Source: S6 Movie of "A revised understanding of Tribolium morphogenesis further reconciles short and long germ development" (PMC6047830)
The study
The author uses live confocal imaging, nuclear tracking and photoconversion of small patches of cells to follow where cells of the Tribolium embryo go while the germband (the elongated, segmenting embryo) forms and extends.

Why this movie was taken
To follow individual ectodermal cells in the segment addition zone (SAZ), the posterior unsegmented region of the germband, while abdominal segments form. The embryo is otherwise untreated, apart from injection of mRNA for NLS-tdEos, a nuclear fluorescent protein that labels all nuclei (magenta); a patch of its nuclei was also photoconverted at the blastoderm stage, for another experiment. Coloured points are added tracking marks, not fluorescence: about 50 nuclei in abutting rows, apparently one colour per row in the first frame. Single panel, posterior to the right, lateral to the top. Each frame is a maximum intensity projection of 15 µm, chosen to show the germband. The printed clock runs from 0 to 200 min, apparently about 10 min per frame. No scale bar is visible in the frames.

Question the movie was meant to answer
How do the positions of neighbouring ectodermal cells in the SAZ change relative to one another over this period?

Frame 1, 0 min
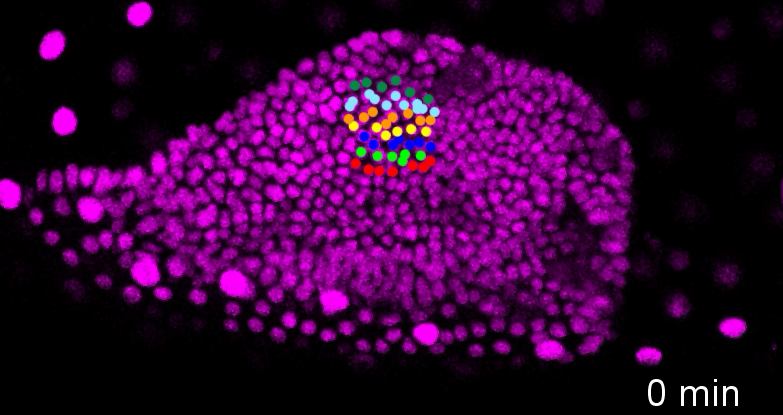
This is the posterior end of a Tribolium germband, whose segment addition zone (SAZ) supplies the cells for abdominal segments. NLS-tdEos marks every nucleus but not membranes, so cell contacts have to be inferred from nuclear positions. The ectoderm is a continuous epithelium, seen here as a dense sheet of small nuclei. The sparse, much larger nuclei around and over it are probably polyploid serosa, and the more widely spaced small nuclei along one margin may be amnion.

In Tribolium, the germband is known to elongate largely by convergent extension: ectodermal cells intercalate between mediolateral neighbours, narrowing the tissue while lengthening it. Pair-rule genes and Toll receptors are implicated in this, and cell division adds further cells. The tracks test whether SAZ neighbours rearrange this way. Intercalation should interleave adjacent rows and stretch the group along the anterior–posterior axis, whereas passive transport would keep their order.

At the start, the posterior germband is still broad and tapers anteriorly, with no segment borders discernible from the nuclei. The tracked cells form a compact patch, about as long as it is wide, in seven abutting rows that run anterior–posterior and are stacked from medial to lateral. Each row remains nearly unmixed with the next, giving a clear reference for later exchange; a single frame cannot show whether intercalation has already begun.

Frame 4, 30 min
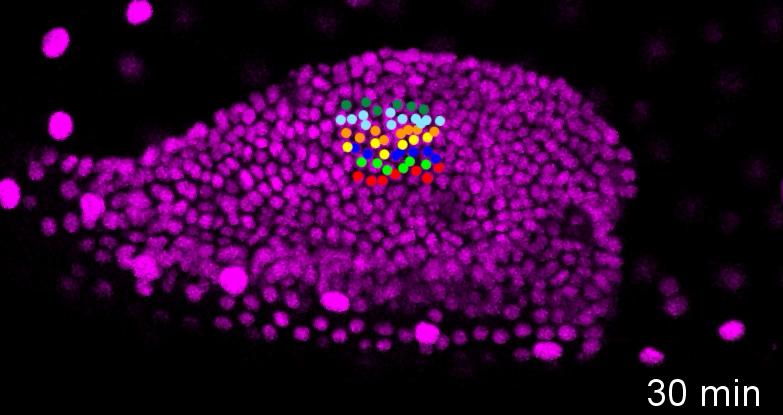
The SAZ ectoderm has begun to converge and extend while the whole germband slides under the serosa. Over the first 20 min the embryo slips backward by about a quarter of the patch's length, then springs forward again by as much within 10 min. Overlying serosal nuclei hardly move, so this is not drift of the egg; contraction of the yolk or embryo is a possible cause. Within that shared movement the tracked patch narrows mediolaterally by about 15% and lengthens along the anterior–posterior axis by about 11–15%. Its outlined area is almost unchanged, as expected if cells rearrange rather than grow. Its lateral cells move toward the midline about twice as far as its medial cells, so the patch is compressed rather than just carried along, and the nearby lateral margin also shifts inward. Some curving of the tissue out of the plane could add to the apparent narrowing.

The rows are starting to interdigitate: cells of the middle rows now sit between those of the next row, and a few of the most medial cells wedge into the row beside them. This fits early mediolateral intercalation, probably driven by remodelling of cell contacts, which nuclei alone cannot show. Row order is still largely kept, so exchange remains local.

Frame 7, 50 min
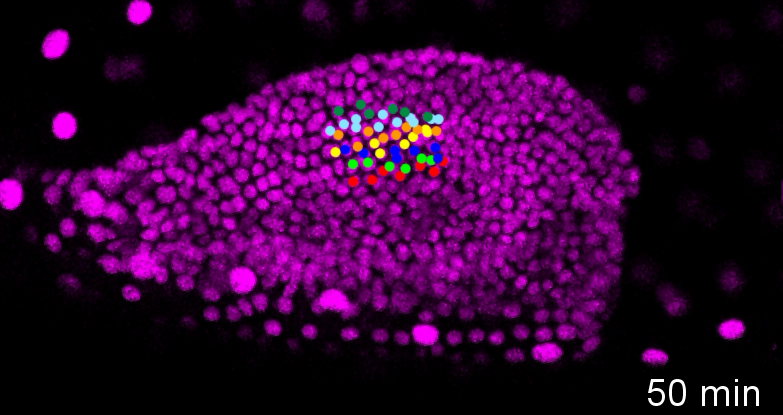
The SAZ ectoderm keeps converging and extending, but unevenly along the tracked patch. The patch lengthens by about another 15%, mainly because its anterior cells move forward while its posterior cells nearly hold position. The distance between its most lateral and most medial rows shrinks by roughly a tenth. That narrowing is concentrated in the posterior half, whereas the anterior end stays about as wide as before. Overlying serosal nuclei shift little, so forward movement of the ectoderm is not egg drift.

Exchange between neighbours deepens. Posteriorly, cells of the fourth row from the lateral side now sit among those of the third, and a most-medial cell lies level with cells from the next two rows. Anteriorly, a fifth-row cell lines up beside a fourth-row cell. Such interleaving supports mediolateral intercalation over simple stretching, although the most lateral and most medial cells still hold opposite sides. At 50 min one posterior fourth-row mark has become two overlapping marks. This could be the first tracked division, or two nuclei lying at different depths, but one cell cannot account for most of the lengthening.

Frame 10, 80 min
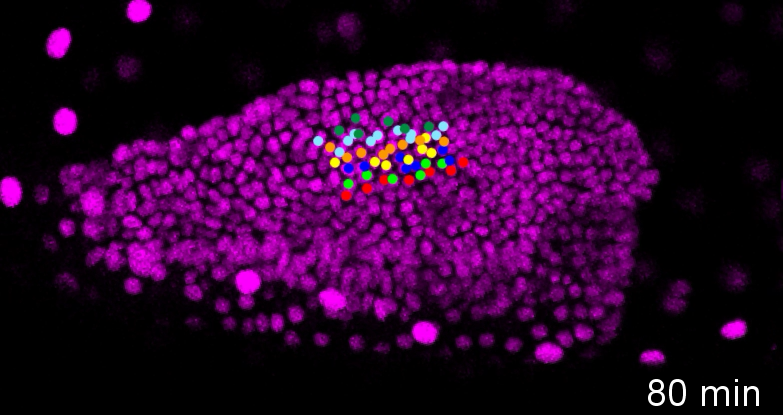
The SAZ ectoderm continues to extend, now toward both ends. Anterior tracked cells still move forward, but the posterior medial cells, which had nearly held position, now move backward as the germband's posterior tip advances. Overlying serosal nuclei barely shift, so this is movement of the embryo beneath them. The patch's end-to-end length grows by about a quarter in 30 min, though the spread of its cells as a whole grows only about 16%, because the outermost cells run ahead. The most medial row lengthens by nearly a third, roughly twice as much as the second row from the lateral side, so extension is probably stronger toward the midline.

The posterior half narrows by about 15% and the anterior half only slightly. Rearrangement now crosses several rows. Anteriorly, a second-row cell slips between third-row cells; posteriorly, a fourth-row cell reaches second-row neighbours and a fifth-row cell comes to lie beside a third-row cell. This strengthens the case for mediolateral intercalation.

A posterior fourth-row cell also divides, so division contributes too. At 60 min its two overlapping marks sit in a dim, even halo, as expected when NLS-tdEos spreads through a mitotic cell; by 70 min the marks have separated.

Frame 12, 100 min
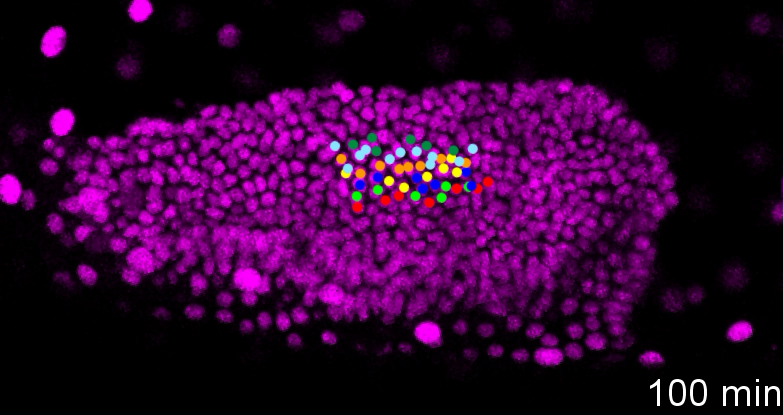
The SAZ ectoderm is still extending, but its local stretching is now combined with backward transport. Anterior tracked cells, which had been moving forward, reverse, while posterior ones move back faster, so most rows lengthen by a tenth or slightly more in 20 min, at about the same rate as before. Medial and lateral rows now extend to a similar degree. The germband's posterior tip moves back too while overlying serosal nuclei hardly move, so the embryo slides beneath them. Extension of tissue anterior to the patch may be pushing it, but the movement also resembles the backward slide of the first 20 min, which was followed by a rebound.

The patch narrows by only a few per cent, mostly near its anterior end, so lengthening now outpaces convergence in the projected plane. Posteriorly, cells from the three most medial rows collapse into nearly a single line, and a second-row cell settles between third- and fourth-row cells. Anteriorly, another second-row cell closes on a fourth-row cell. These exchanges extend the evidence for mediolateral intercalation. The lateral margin also moves inward as the whole patch shifts medially, so some rolling of the germband could contribute to the shared medial shift.

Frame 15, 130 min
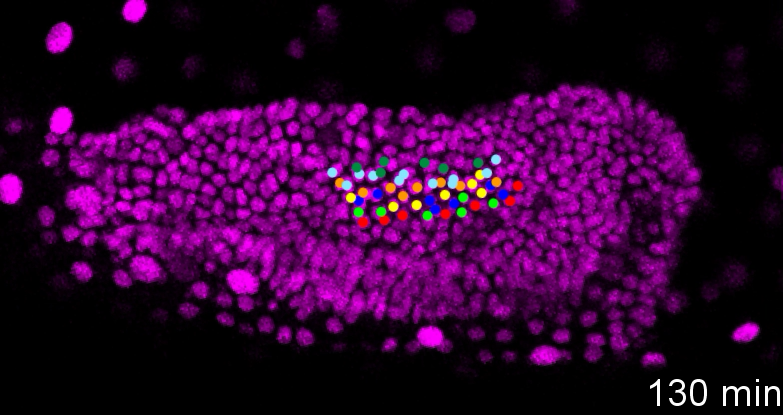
The SAZ ectoderm keeps converging and extending, and its lengthening is independent of whole-embryo movement. The germband first slides forward beneath nearly stationary serosal nuclei, then abruptly backward in the last 10 min, yet the tracked patch lengthens steadily throughout, by about a fifth. This is back-and-forth sliding, perhaps driven by yolk contractions, rather than steady pushing from anterior tissue.

Most rows lengthen to a similar degree. Narrowing is clearest in the anterior and middle patch, roughly 10–15%, while the posterior end hardly changes. The germband's lateral margin likewise bends inward beside the patch but stays broad behind it, so convergence may be weaker nearer the posterior tip.

In the middle, a second-row cell has inserted between two neighbouring third-row cells, doubling their spacing, so cells of these rows now alternate almost in single file. More medially, a seventh-row cell similarly lines up between two sixth-row cells. These insertions are direct evidence for mediolateral intercalation. Unmarked nuclei also now lie between first-row cells, so untracked neighbours enter along the lateral edge.

At 120 min a first-row cell lies in a broad, dim, even halo that is gone by 130 min, probably a cell in mitosis with NLS-tdEos released from its nucleus.

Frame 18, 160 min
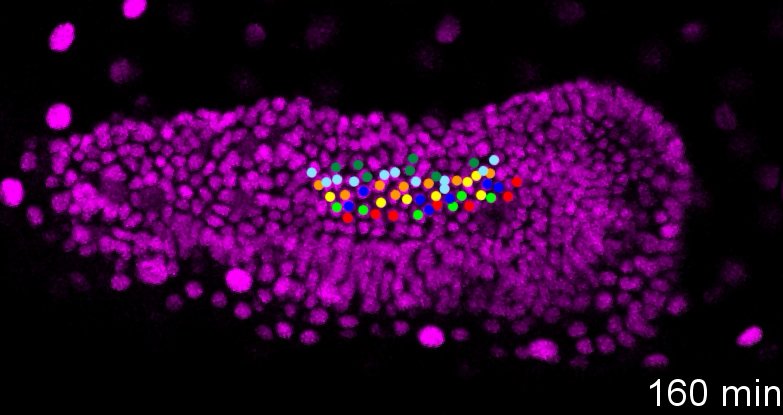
The SAZ ectoderm is still converging and extending, but more slowly: the tracked patch lengthens by about a tenth in 30 min, roughly half the preceding rate. Its anterior cells move forward while its posterior cells barely move, so the gain is real stretching rather than sliding. The germband's lateral margin bends further inward behind the middle of the patch, and the patch narrows by about a tenth, slightly more in its anterior and middle parts than posteriorly.

An anterior exchange looks like a classic neighbour swap. A sixth-row cell slips ahead of a fifth-row cell to meet a fourth-row cell, and the fifth-row cell comes to lie beside the seventh row. This is mediolateral intercalation, probably through junction shrinkage and regrowth that nuclei cannot show.

Division also contributes. At 140 min the first-row cell that had lain in a dim halo 20 min earlier becomes two marks, stacked mainly mediolaterally, as expected of daughters separating after mitosis. Several transient dim areas lateral to the patch and ahead of it are probably other mitotic cells with NLS-tdEos in their cytoplasm, although some nuclei could have left the projected depth.

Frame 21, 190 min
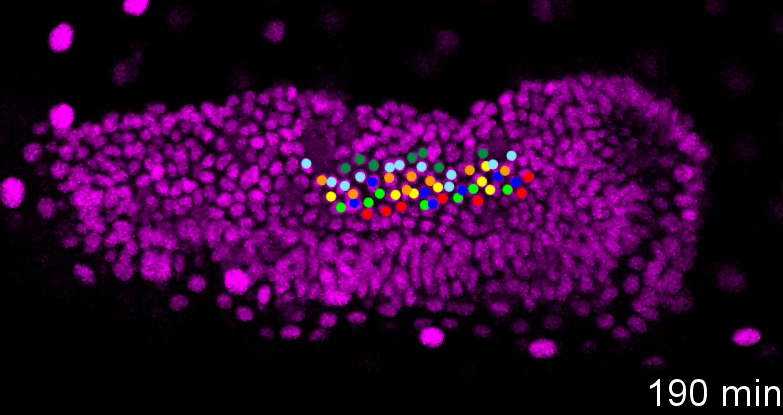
The SAZ ectoderm keeps extending slowly, by about 5–8% in 30 min, with cell division contributing. The embryo slides backward beneath nearly stationary serosal nuclei, then partly forward again, but this shared movement does not explain the stretching. Most intermediate rows lengthen while the most lateral and most medial rows do not. The patch no longer narrows: its anterior and middle parts widen by about 5% and the posterior part is unchanged, so lengthening is no longer matched by convergence here.

At 180 min an anterior sixth-row cell lies in a dim, even halo, and by 190 min its mark has become two, a division. The paired first-row marks persist and turn from mediolateral toward anterior–posterior alignment, so rearrangement of these probable daughters adds to length. Dim gaps beside the patch, most obvious at its anterior lateral corner, are probably clustered mitoses, though loss of some nuclei from the projected depth is possible. Next to this gap, the foremost second-row cell separates from its third-row neighbour.

Posteriorly, a fourth-row cell abuts a first-row cell, so mixing across rows persists.

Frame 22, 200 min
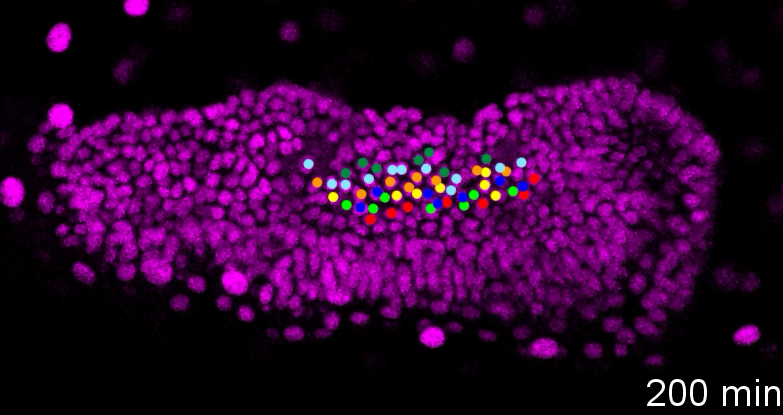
The SAZ ectoderm stretches only slowly within the tracked patch: it lengthens by about 1–2% in these 10 min and does not clearly narrow. Tracked cells move slightly backward, while nuclei along the germband's posterior rim move more than twice as far and overlying serosal nuclei stay almost still. Extension is thus probably now stronger in the tissue between patch and tip, although a rolling posterior fold could exaggerate the tip's advance.

Local exchange continues: the foremost third-row cell moves forward against its neighbours, and a posterior second-row cell closes on a third-row cell. The daughter pairs in the first and sixth rows persist; the sixth-row pair moves slightly apart while the first-row pair keeps its spacing. A dim, even area beside the posterior patch has enlarged, probably more cells entering mitosis, though loss of depth is possible.

Over 200 min, the patch has gone from about as long as wide to about four times longer than wide, and its rows have interleaved: fewer than half of the pairs of adjacent nuclei at the start are still adjacent. That supports mediolateral intercalation as a main source of extension, with three divisions among the tracked cells adding a few more.

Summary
The germband elongates as ectodermal cells in the SAZ exchange neighbours within a continuous sheet. At 0 min the tracked cells form seven ordered rows in a patch about as long as wide. By 50 min the patch is longer and narrower and adjacent rows interdigitate; by 100 min it is just over twice as long as wide, with cells mixing across several rows. At 130 min second- and third-row cells alternate almost in single file, and by 160 min the patch is over three times longer than wide. Lengthening is slow from about 150 min, and narrowing stops after about 160 min, while between 190 and 200 min the posterior rim moves more than twice as far as the patch. Overall the patch lengthens about 2.5-fold and narrows by roughly 30–40%. Nearly stationary serosal nuclei show that this is not egg drift. Narrowing is too small to balance the lengthening, so the patch's projected area grows after 50 min. Intercalation is therefore not the whole explanation; three tracked divisions add little by themselves.

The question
Neighbouring ectodermal cells move between one another mediolaterally and spread along the anterior–posterior axis. Seven nearly unmixed rows at 0 min are interleaved locally by 50 min and across several rows by 100 and 160 min. Of the pairs of nuclei adjacent at the start, about three quarters are still adjacent at 50 min and under half at 200 min. Mixing is limited: at 200 min the most lateral row still lies mainly laterally and the most medial row mainly medially. The insertions at 130 min and the neighbour swap at 160 min are the best single events. The movie answers clearly how relative positions change. It only partly explains the mechanism: nuclei do not show junctions, forces or gene requirements, projection hides depth, and one patch in one embryo cannot represent the whole SAZ.

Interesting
1. The patch's projected area grows by about 40–55%, mostly after 50 min, while the marks increase only from 51 to 54. Unmarked nuclei do appear inside its outline, notably between first-row cells by 130 min, so entry from the lateral edge explains part of it. Flattening of the tissue, or cells coming up from depth, could explain the rest. Membrane labelling with 3D tracking of every cell would separate these.

2. Three tracked cells divide: a fourth-row cell at about 60 min, a first-row cell between 120 and 140 min and a sixth-row cell between 180 and 190 min. Each passes through a dim, even halo, as NLS-tdEos does in dividing blastoderm cells in another movie of this study. Similar transient dim areas lie beside the patch from the first frame and become commoner after about 140 min, so mitoses may be locally clustered. I am confident of the divisions, less so of clustering. Blocking division is known to shorten Tribolium germbands [PMC5633189]; phospho-histone H3 staining or a live chromatin marker would show where divisions cluster.

3. The germband slides forward and back beneath nearly still serosal nuclei, notably at 0–30 and 100–130 min, while the patch keeps stretching. Embryo and serosa therefore seem mechanically uncoupled here. The sliding is clear; yolk contraction as its cause is a guess. Imaging yolk actomyosin, or inhibiting it locally, would test this.

